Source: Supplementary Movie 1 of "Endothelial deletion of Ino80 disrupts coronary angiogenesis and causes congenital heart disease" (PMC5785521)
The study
The authors delete Ino80 in endothelial cells of mouse embryos and study the developing heart wall and coronary vessels. They also use cultured endothelial cells to test what Ino80 does in cell migration.

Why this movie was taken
It is the control condition of a scratch (wound) assay, to be compared with a companion movie of cells treated with Ino80-specific siRNA. Primary human umbilical vein endothelial cells (HUVECs) were transfected with negative control siRNA; 48 h later the growth area was scratched to leave a cell-free gap. Single panel, greyscale transmitted-light images (they look like phase contrast) from a wide-field microscope with a temperature-controlled CO2 chamber; no fluorescent marker is mentioned. One image was taken every 15 min for a stated 24 h; the clock printed at top left reads 0 hr in the first frame and 22 hr in the last. Scale bar 100 µm (the unit is printed as "m" in the file description, presumably µm).

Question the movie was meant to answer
How do control endothelial cells behave after the monolayer is scratched, individually and relative to their neighbours, and what happens to the cell-free gap over time?

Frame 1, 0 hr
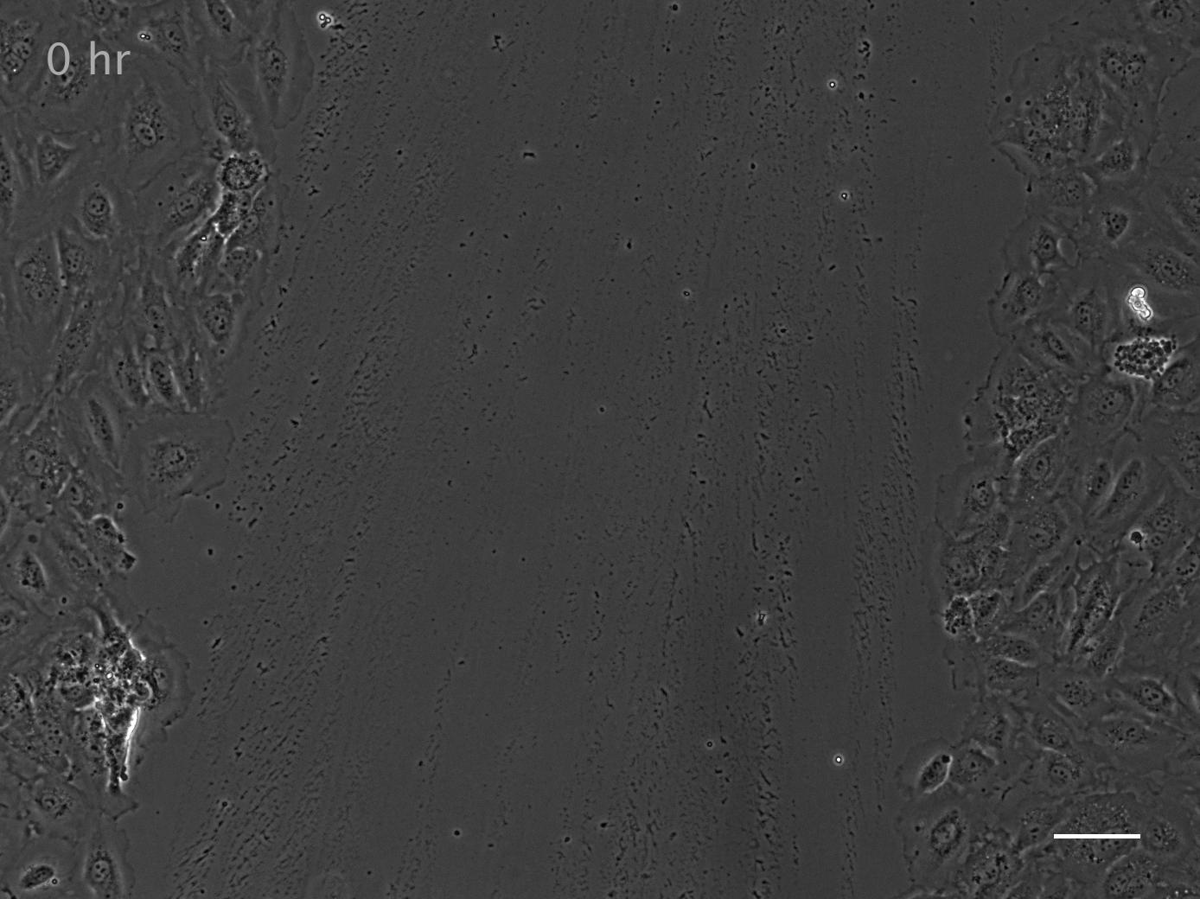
These are primary human umbilical vein endothelial cells, which in a vessel form a single-layered lining held together by VE-cadherin junctions and anchored to matrix through integrins. A confluent sheet is largely quiescent because contact on all sides restrains movement. A scratch removes that contact along one border. In other endothelial wound assays, Rac-driven actin assembly then pushes lamellipodia into the free space, and pulling through junctions recruits the cells behind, with division sometimes adding more. Here the cells carry control siRNA, so the movie sets the baseline for how far they advance, and whether they stay attached to neighbours, when Ino80 is present.

At the start, two cobblestone-like sheets of polygonal to elongated cells face each other across roughly 0.8–0.9 mm of substrate, a distance of many cell diameters. No intact cells remain in the gap; streaks running along it are probably matrix or cell remnants left by the scraping tool. Some margin cells are already flattened, with thin, broad skirts of cytoplasm facing the gap, so spreading has probably begun before this first image. Refractile clumps at the left margin are probably cells damaged or piled up by the scratch. Behind the edges the sheets look closely packed, and one frame cannot yet show migration.

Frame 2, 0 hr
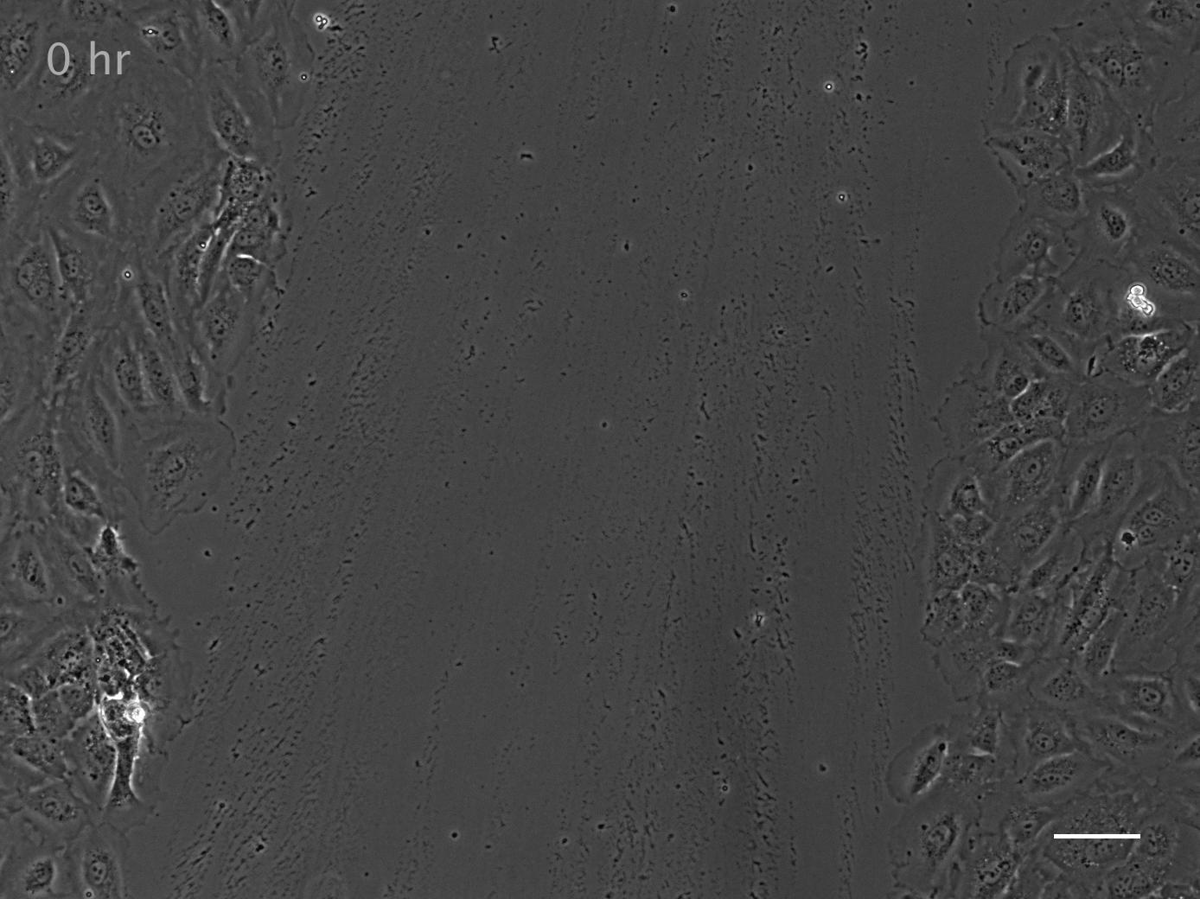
In this first quarter of an hour, the margin cells are mainly spreading and re-anchoring rather than migrating as a sheet. On the side of the gap farther from the refractile clumps, thin lamellae push roughly 10–35 µm onto bare substrate while most nuclei behind them move little. That pattern fits actin polymerising at the free edge, probably through Rac and Arp2/3, with new integrin adhesions holding the gain. The opposite margin is slower; its large flat cell has barely advanced.

Cells disturbed by the scratch are also recovering. Several granular, contracted cells in both sheets have flattened and show clearer outlines, and the large clump has loosened and changed shape, though part remains refractile. So my earlier reading of the clumps as damaged needs softening: at least some of their cells are alive and re-spreading, probably as their cortical contraction relaxes.

Border cells still touch their neighbours and none has broken away, so the gap has narrowed only slightly.

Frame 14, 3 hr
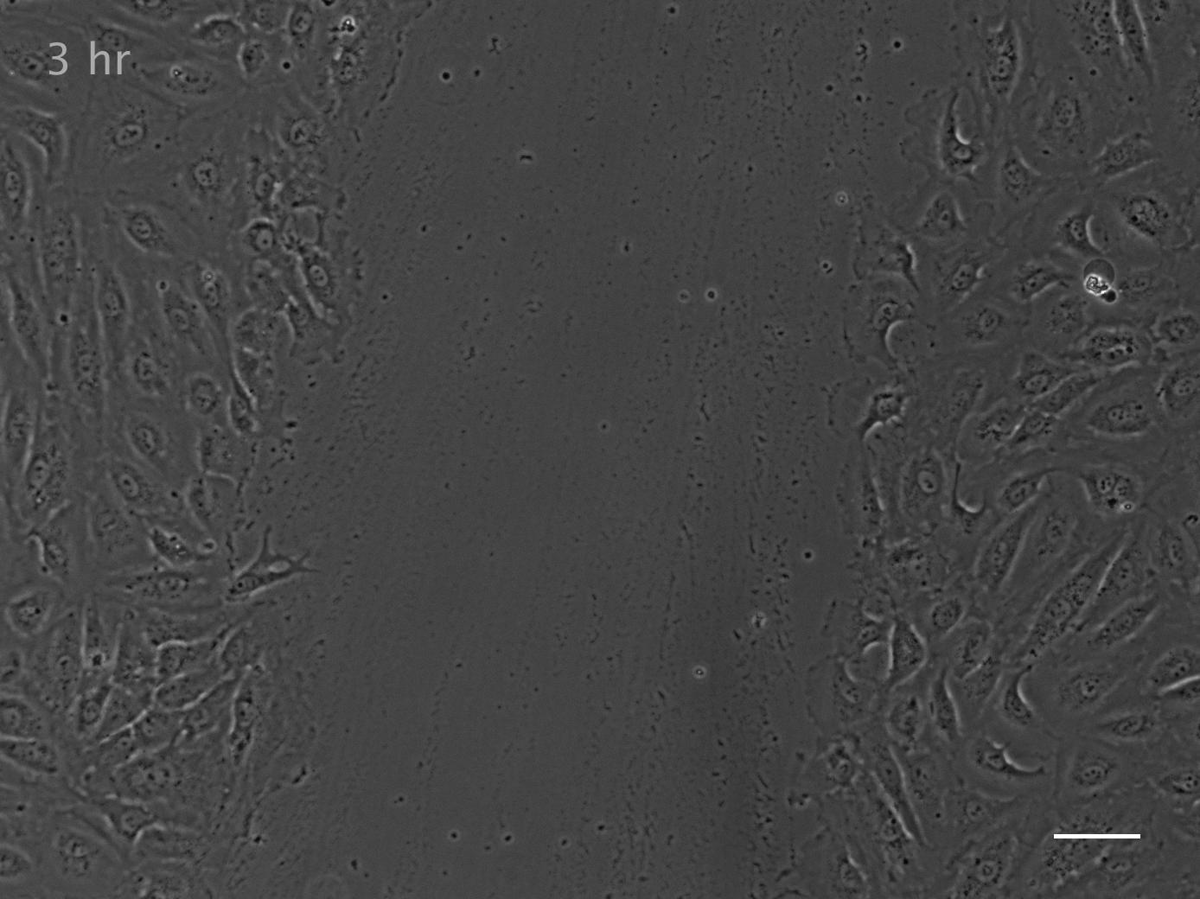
The margin cells have moved from spreading to migrating, and the rows behind are following. Both edges advance about 75–150 µm over most of their length, narrowing the gap to roughly 0.6–0.7 mm. Cell bodies now move along with the lamellae. Many leaders carry a broad, thin lamella in front of a compact, often crescent-shaped body, the form expected when actin pushes the front and myosin contraction pulls up the rear.

The margin that lagged has caught up. Its clump has dispersed into flattened, elongated cells that now help lead the advance, so most were viable. One branched cell beside them reaches ahead of its immediate neighbours but still appears to touch the sheet at its rear.

Two front-row cells of this margin also divide, around 2.5–3 hr. One rounds into a bright ellipse and is replaced by two flat cells 15 min later; the other, farther along the edge, rounds, splits and flattens within about 45 min. So leading the advance does not exclude mitosis, but two divisions cannot move both fronts; spreading and movement probably account for most of the gain.

Followers on both sides lengthen and look less tightly packed. Junctional pulling could recruit these rows, though relief from crowding would look similar. Many lie oblique or parallel to the edge rather than aiming at the gap.

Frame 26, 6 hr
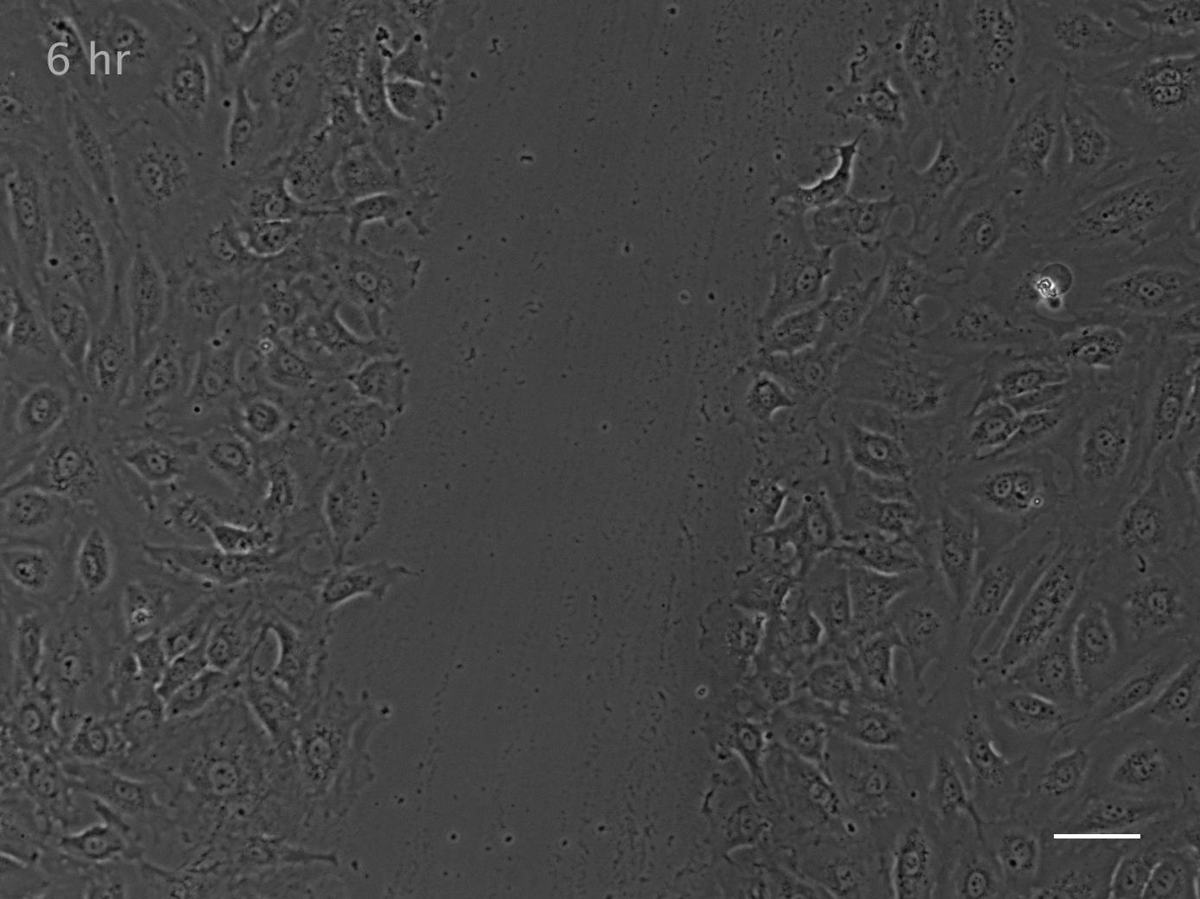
Both sheets keep advancing while staying continuous, and cells in and near their fronts keep dividing. Each margin gains roughly 70–140 µm in these three hours, about the earlier pace, leaving a gap of about 0.4 mm. The steady pace suggests a self-renewing cycle of protrusion, adhesion and rear retraction, not just a burst of spreading after injury.

Several cells in or near the front rows round up and split. Pairs of bright daughters appear in both sheets around 4–5 hr, and two more cells of the once-lagging sheet round up late in the interval; daughters flatten back into the layer within about 15–30 min. Division therefore adds cells, but the few events seen cannot explain two whole fronts moving. Like the earlier two, they come too soon for the scratch to have drawn resting cells into the cycle, so these cells were probably already cycling.

The deep recess in the once-lagging margin has filled, and leaders extend ragged lamellae while still touching followers. Deep in the opposite sheet, a refractile body, probably a dying cell or debris, shifts about 55 µm gapward, suggesting that interior cells move too.

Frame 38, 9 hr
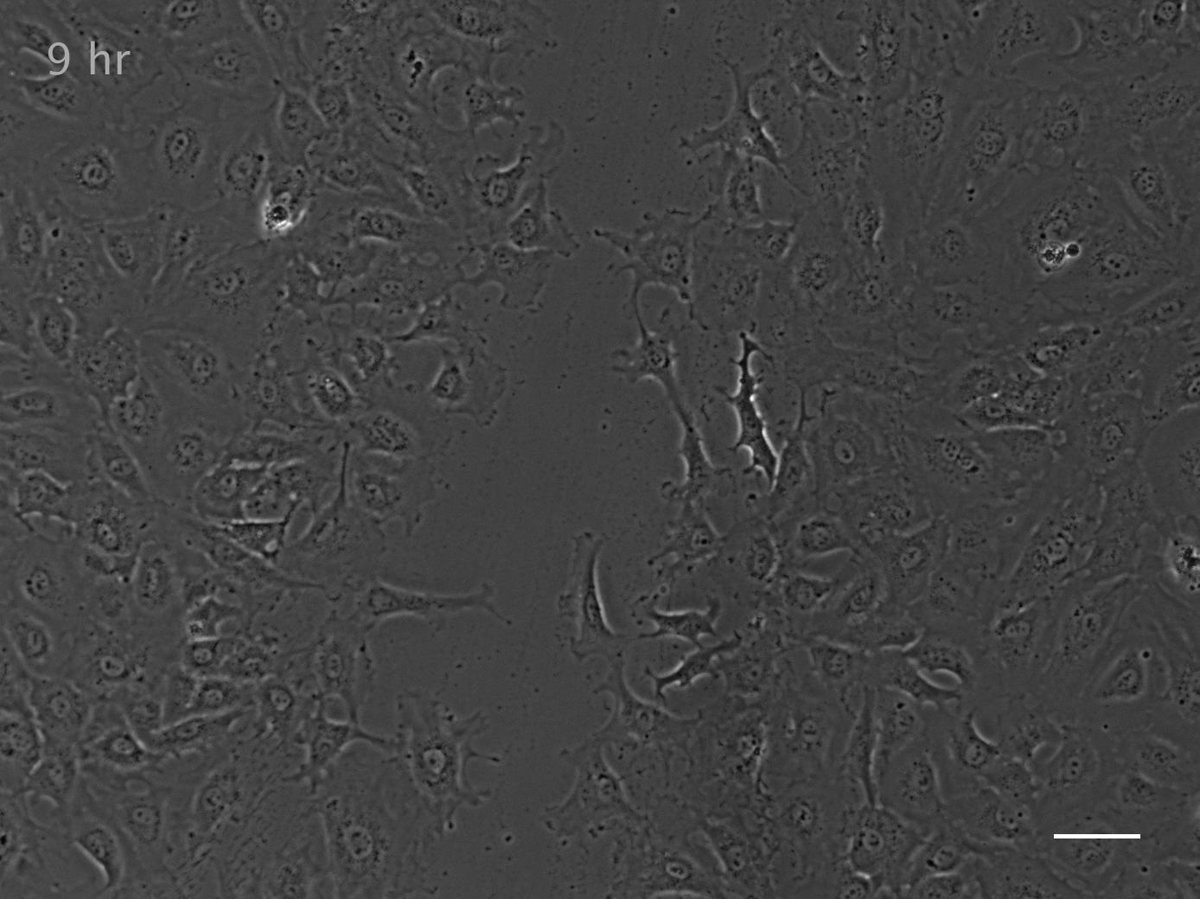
The two fronts keep advancing, but they now break into projecting leaders and lagging stretches instead of moving as even borders. They gain roughly 50 to over 200 µm, leaving a gap that varies from a few tens of micrometres between the nearest leaders to about 0.25 mm in the recesses.

Leaders lengthen and become branched, and several stay linked in a chain by thin processes, as expected if traction outpaces followers while VE-cadherin junctions hold. One crescent-shaped cell now touches the sheet only at its base, if at all. Behind the same front, cells draw out along the edge and one becomes narrow and refractile, probably contracting under tension, so cohesion is looser than before.

At least six cells round up and split behind this front, mostly well back from the edge, and the once-lagging sheet adds at least one more division late in the interval. Division probably replenishes the sheets more than it propels them. The refractile body I used as evidence of interior movement now shifts mainly parallel to the gap, so it is a poor guide to gapward flow.

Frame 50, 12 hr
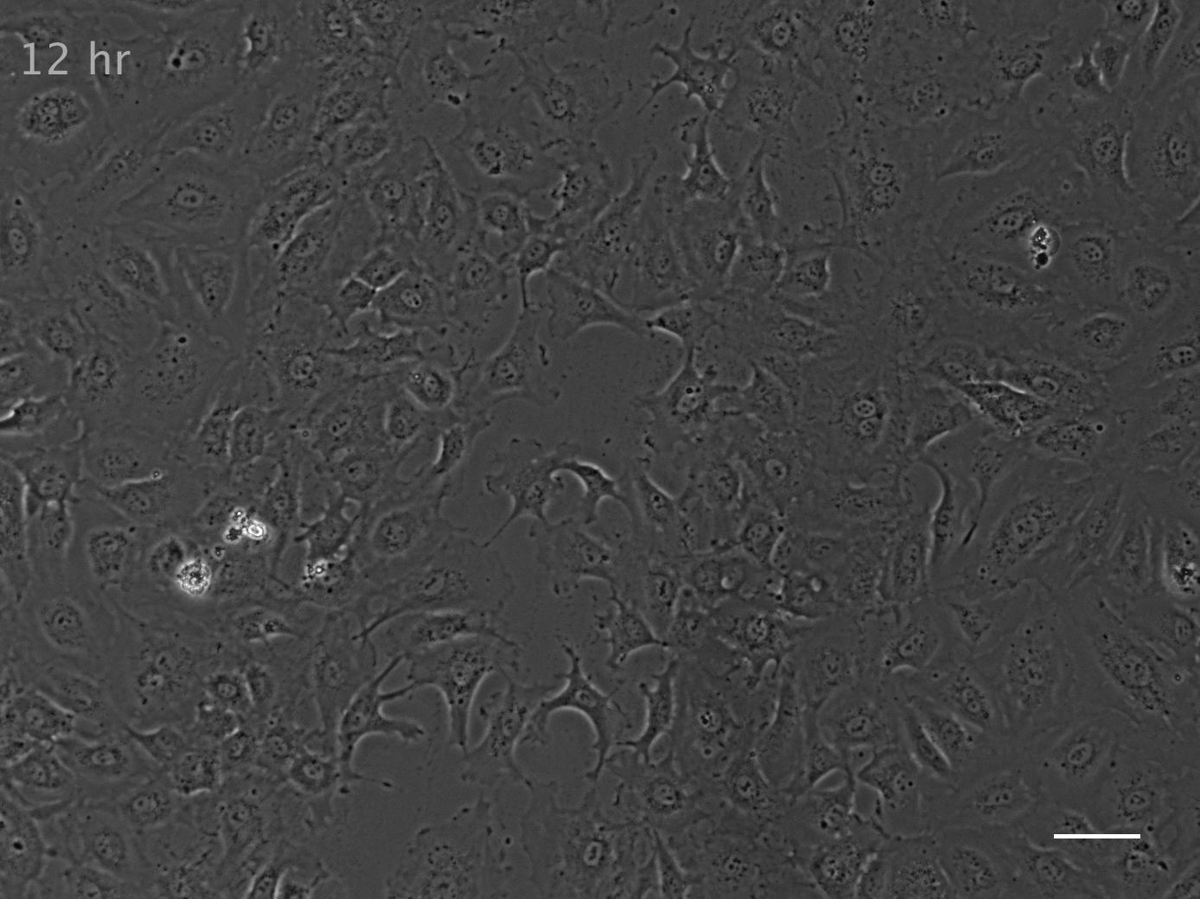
The two sheets begin to join, turning one continuous gap into separate bare pockets. Leaders first touch across it around 10 hr. By 12 hr, bridges and broader areas of contact span much of its length, leaving pockets up to roughly 0.1–0.2 mm wide. Concave, arched cells at their borders suggest actomyosin tension between adhesions. VE-cadherin junctions may be forming where the sheets meet, but contact alone cannot show that.

Mitosis loosens the front while this happens. A leader of the sheet that advanced first draws in its processes around 10 hr, becomes a smooth sphere alone on bare substrate and splits within about 30 min. Its daughters re-spread in the next 15 min and rejoin that sheet. One then stretches back out on a lengthening neck and is briefly isolated just before 12 hr, until it links to another stellate leader. Cells are known to dismantle integrin adhesions on entering mitosis (PMC9106588), which could explain the release; nothing here reports adhesion.

Division continues within both sheets too, including a cell near the once-lagging margin around 10 hr. The narrow refractile cell becomes stellate and re-spreads over about an hour, so its contraction was reversible. Deeper in the once-lagging sheet, other cells become granular and fragment, staying refractile for over two hours. They are probably apoptotic, while the surrounding layer remains largely continuous.

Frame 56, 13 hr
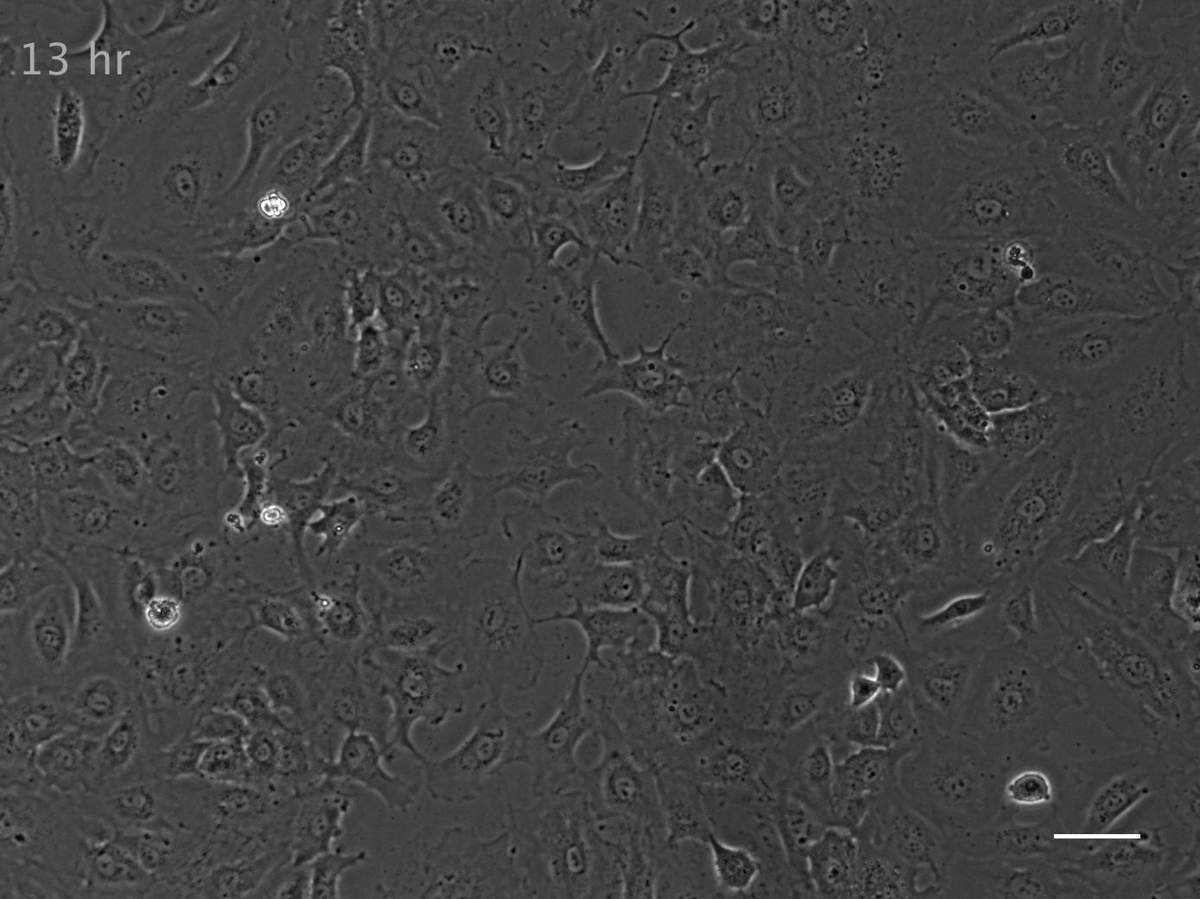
The two sheets are knitting together across the gap, reducing its bare area to smaller pockets. Cells from both sides reshape around the largest central space. One spreads into it as a stellate cell and stays linked to a neighbour by a drawn-out process, so closure now relies on individual cells extending and bridging as much as on advancing fronts. The remaining pockets are mostly about 0.1 mm across or less, with concave borders that still suggest actomyosin tension. Protrusions persist where the sheets meet, so contact has not yet quieted these cells.

Division continues alongside closure. One cell behind the once-lagging margin rounds up, splits and begins flattening within about 45 min, and at least two cells in the opposite sheet also divide. In contrast, a nearby cell turns lobed and refractile and stays so for over an hour without producing spreading daughters, so it is probably apoptotic. The older refractile bodies also persist, but surrounding cells keep the sheet largely continuous.

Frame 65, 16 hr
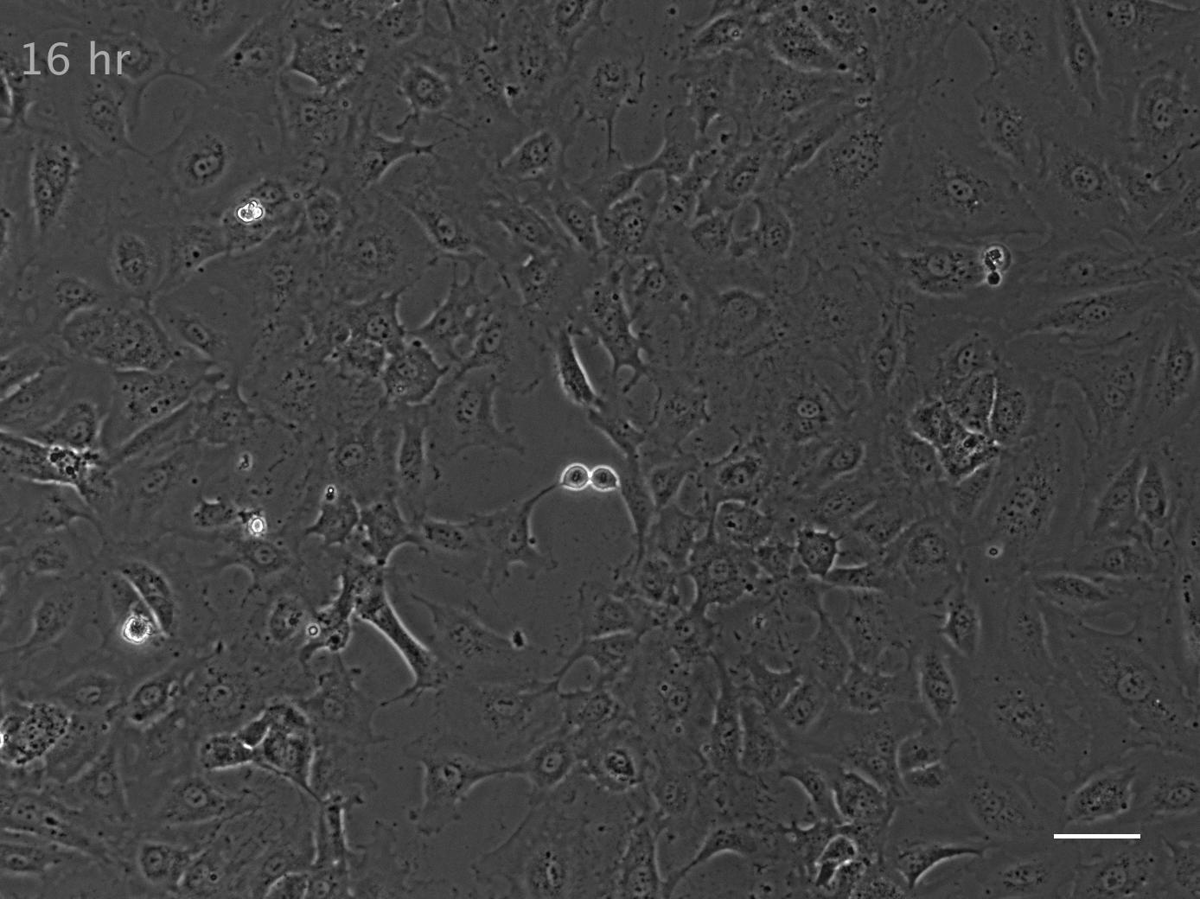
Closure turns uneven: the joined cells fill some bare pockets while pulling others open, so contact has not yet made a stable sheet. Beside the earlier central stellate cell the layer becomes mostly continuous, but just below it a new pocket opens. It starts where a spread cell lets go to divide: the cell rounds up around 14 hr, bare substrate appears around it, and 15 min later its daughters lie drawn in against the sheet that advanced first. The flat cell on the other side contracts into a thin crescent at the same time. Mitotic release of adhesions probably began the gap, and contraction of its borders widened it to roughly 0.15 mm during the 15th hour. The crescent cell stretches into a thin arch, then shortens and appears to release its lower end, as actomyosin tension between few adhesions could explain.

At the pocket's upper edge, a contracted, elongated cell becomes the two refractile daughters seen at 16 hr. They still touch neighbours through thin processes, so this division does not fully sever the bridge. Elsewhere several cells round up, and one pair of daughters flattens within about 30 min. The lobed body persists without re-spreading, strengthening the case for cell death.

